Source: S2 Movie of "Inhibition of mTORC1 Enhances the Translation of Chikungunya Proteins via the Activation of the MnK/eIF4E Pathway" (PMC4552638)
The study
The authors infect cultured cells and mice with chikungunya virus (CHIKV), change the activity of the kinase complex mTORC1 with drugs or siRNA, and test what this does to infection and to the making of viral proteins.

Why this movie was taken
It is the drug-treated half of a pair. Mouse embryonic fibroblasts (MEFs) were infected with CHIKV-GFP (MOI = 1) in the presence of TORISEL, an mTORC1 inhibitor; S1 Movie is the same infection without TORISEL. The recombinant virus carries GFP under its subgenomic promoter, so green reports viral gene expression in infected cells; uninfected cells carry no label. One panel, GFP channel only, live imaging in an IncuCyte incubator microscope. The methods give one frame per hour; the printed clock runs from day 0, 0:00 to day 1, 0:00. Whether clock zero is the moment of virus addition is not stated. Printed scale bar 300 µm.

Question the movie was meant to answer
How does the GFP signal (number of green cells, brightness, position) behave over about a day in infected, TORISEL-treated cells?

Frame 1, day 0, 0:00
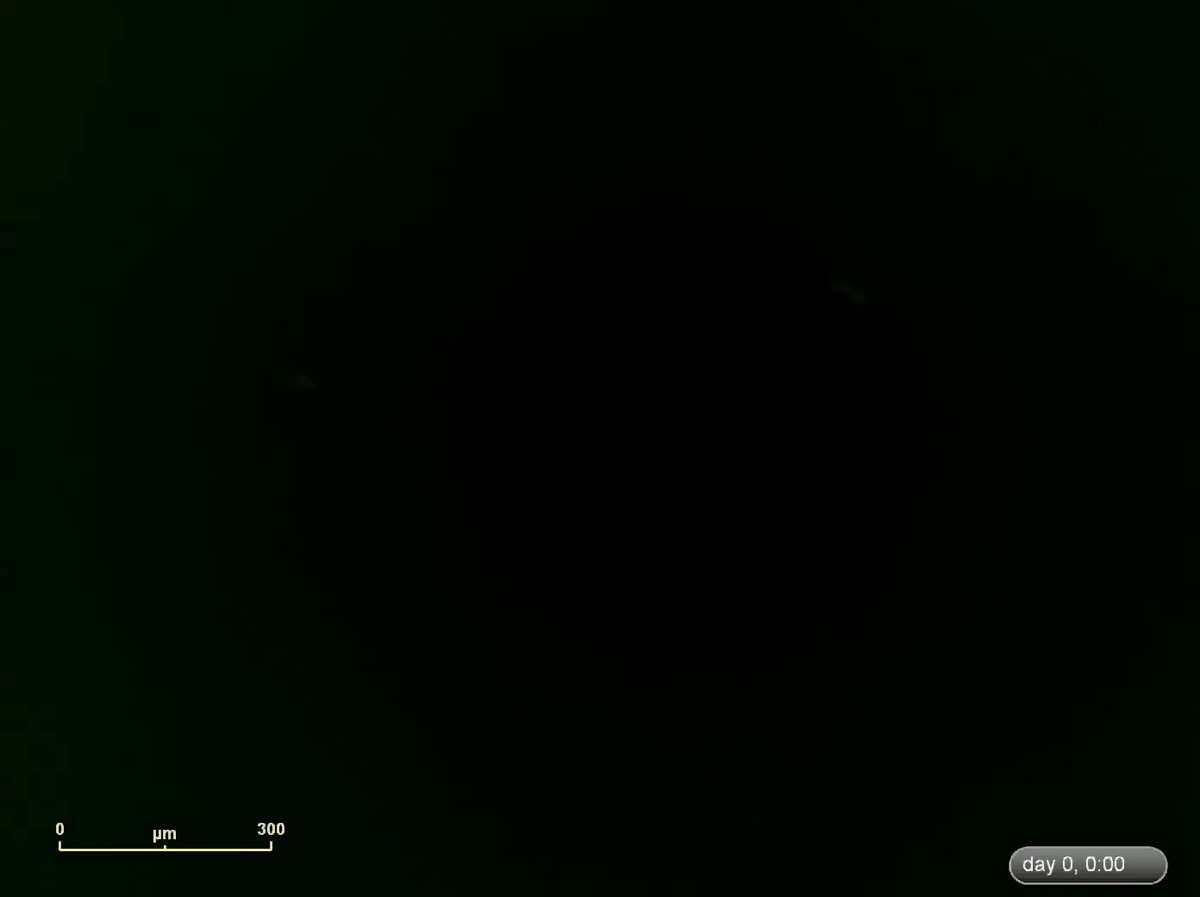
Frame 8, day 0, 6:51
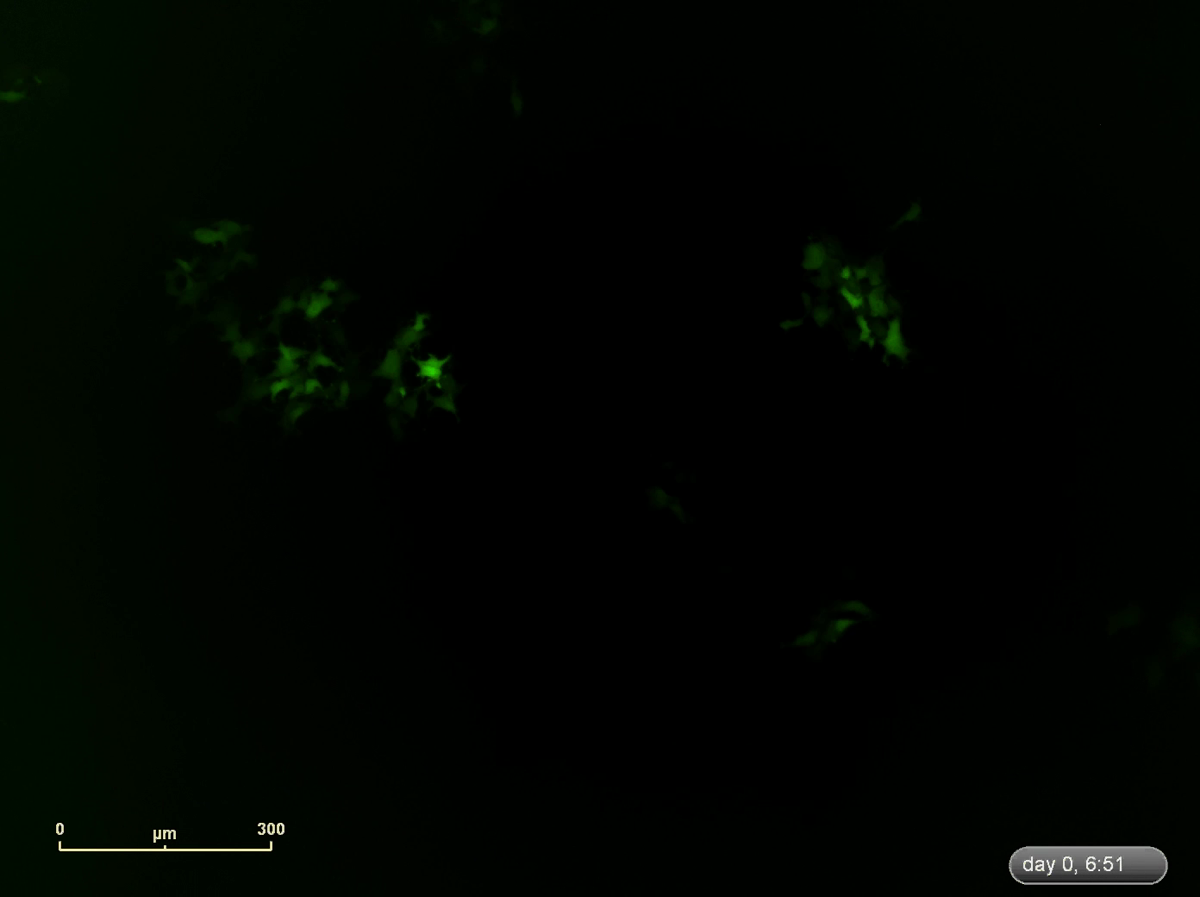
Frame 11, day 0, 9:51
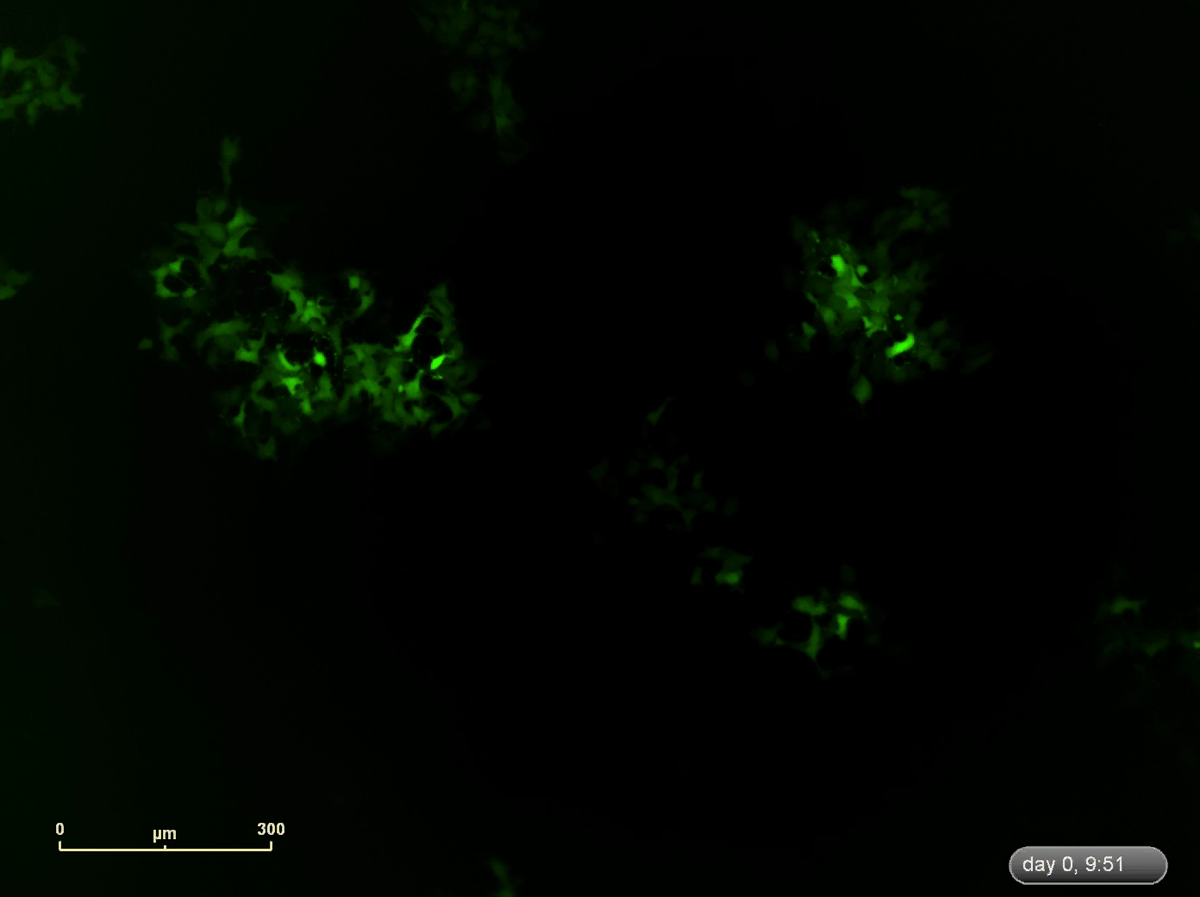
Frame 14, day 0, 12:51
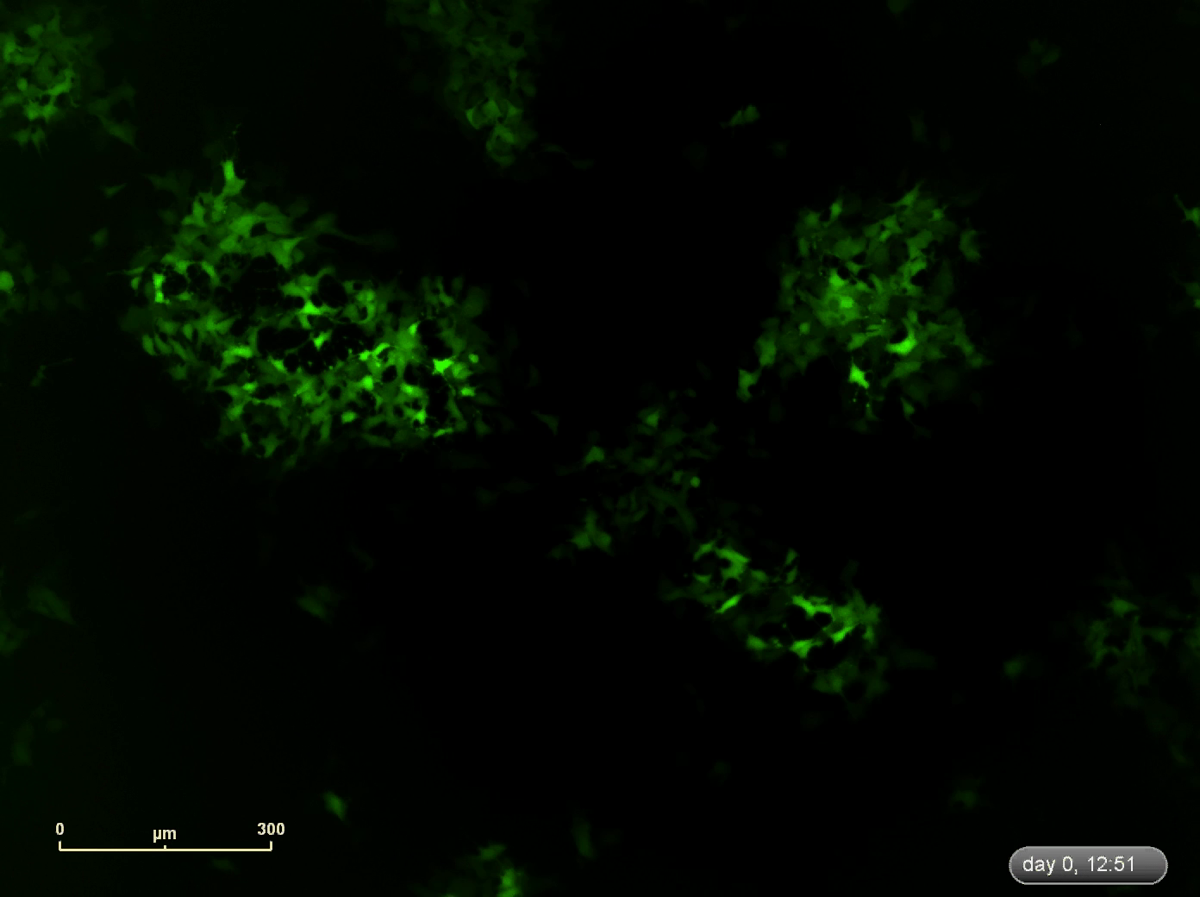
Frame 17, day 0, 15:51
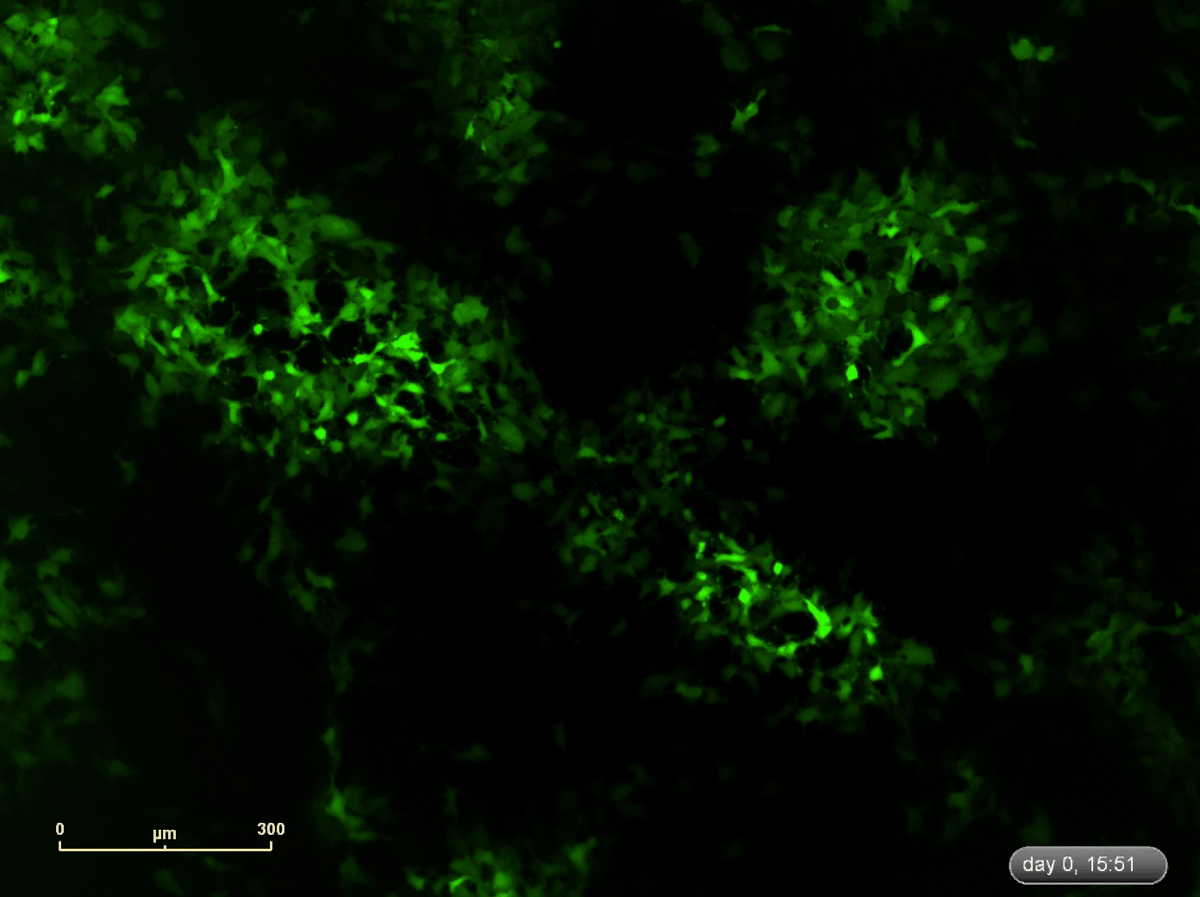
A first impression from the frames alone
Neighbours light up too soon after founder cells for a plain sequential infection cycle. Founder cells are faint at 0:00-1:51, yet groups of GFP-positive neighbours surround them by about 4:51-6:51. A neighbour infected by a founder must still pass entry, replicase synthesis and RNA replication, usually several hours, so it was probably infected before or just as the founder became visible. Possible explanations are virus release before the founder's GFP is detectable, direct transfer between touching cells, a clumped inoculum, or infected sister cells expressing at different times. This timing puts a limit on the progeny-virus reading of the earliest clusters.

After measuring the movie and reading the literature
Neighbours of first infected cells glow hours later
In all eight clusters followed, cells next to the first virus-infected cells begin to glow two to five hours later, with or without the drug; this fits virus passing from cell to cell in ordinary rounds, although the film cannot show when any cell was infected.

The test that would decide this, adding antibody after entry or measuring entry-to-GFP delay, was not done in these films. Timing can be described; cause remains inferred.

The first reader saw groups of green neighbours around the earliest infected fibroblasts within hours, and thought this too soon for one cell to infect the next. The timing is real. Neighbours followed a founder in 8 of 8 foci, five in the drug-treated film and three in the untreated one. In the four foci where the founder's own start was seen, the lag was 2-4 hours; in the other four the founder was already green at 0:00, so only a minimum is known. Sampling adds an hour of error each way. At frame 6, 15% of pixels 25-75 um from founders were positive, against 0.2% beyond 150 um. The untreated film shows that the effect does not require the drug.

What does such a lag measure? If both cells need the same time from entry to visible GFP, that time cancels. What remains is the founder's time from infection to first effective transmission. A neighbour may well have been infected just as its founder became visible, as the reader inferred, and this is compatible with sequential spread, because GFP and the structural proteins both come from the subgenomic promoter (Fig 4B). It need not limit the progeny reading.

Growth of green area dipped and then burst in six of seven foci tested; the untreated focus b did not dip first. A clear second burst, 4-5 hours later, came in only three of seven: C, and untreated a and b. These three fit successive rounds of infection. The other four do not show it clearly: B and D lie in small crowded regions, F shows a weak rise, and untreated c, at the image edge, stayed nearly flat until frames 15-16. For those four, an inoculum that seeded neighbours at the start is not excluded.

One set of numbers counts against the simple account. All four uncensored lags and all three burst intervals are shorter than the 6-8 hours quoted for a chikungunya cycle. Early first transmission, or neighbours hit by more virions and lighting up faster, would reconcile them; neither was measured. Extensions between cells are known for alphaviruses but were detected from about 6-7 hours, and the films cannot tell contact transfer from free virus.

The paper plots total green counts (Fig 4B), not this lag, in what I read. I judge it most likely an ordinary consequence of the viral life cycle, at about 72%.

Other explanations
Clumped inoculum or co-infected neighbours with delayed expression (about 15%): for, short lags and a founder pair lit together (C, f1); against, second bursts in 3 of 7 foci, which a single seeding would not readily give. A dip followed by one burst does not exclude it, so the first ring in the other 4 foci is not settled.
Direct transfer through contacts or extensions (part of the 72%; about 12% as the main route): for, early neighbours are near; against, extensions in SINV detected from about 6-7 h p.i.. Not separable here.
Infected sister cells (about 4%): against, several faint neighbours beside a bright founder. Some founder pairs may be sisters.
Glow, cell processes or compression for the whole effect (about 3%): explains part of B at f5; not the separate cell bodies seen in the other foci by f7.
Pushing-on of virions as in vaccinia: not required, not excluded.

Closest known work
Nearest: PMC7660575 (opened in passages): CHIKV with subgenomic GFP, BHK and MEF; states a 6-8 h cycle and treats 8 h as one cycle. Same kind of reporter; differs in having no founder-to-neighbour lag in the passages read. What is left as new is only the lag values and burst intervals in these two movies.
PMC5158078 (opened in passages): alphavirus extensions of 10-60 um from about 6-7 h p.i. that mediate transmission.
PMC11796390 (opened in passages): CHIKV extensions, MEFs included, antibody-resistant transmission.
PMC5312085 (opened in passages): SINV in BHK, replication and release significantly increased at 6 and 9 h p.i.
PMC3187608 (opened in a passage), PMC3709573 (abstract only): vaccinia spreading faster than replication allows.
PMC5850396, PMC3265296 (opened, no match for hours). PMC7150963 (opened in passages; nothing on this lag).

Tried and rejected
Dating infection from the clock: zero is undefined. Areas within 170 um: foci overlap, replaced by smaller regions, which in turn limit second bursts in B and D. Automatic counts: in C one count at f2-4 is the partner founder; in B some f5 objects are processes. Automatic founder tracking jumps cells after about f6. Regular bursts in every focus: rejected, second burst clear in 3 of 7. Drug effect on lag: not tested, 5 against 3 foci, half left-censored. Literature searches gave no measured first-release time for CHIKV in MEFs.

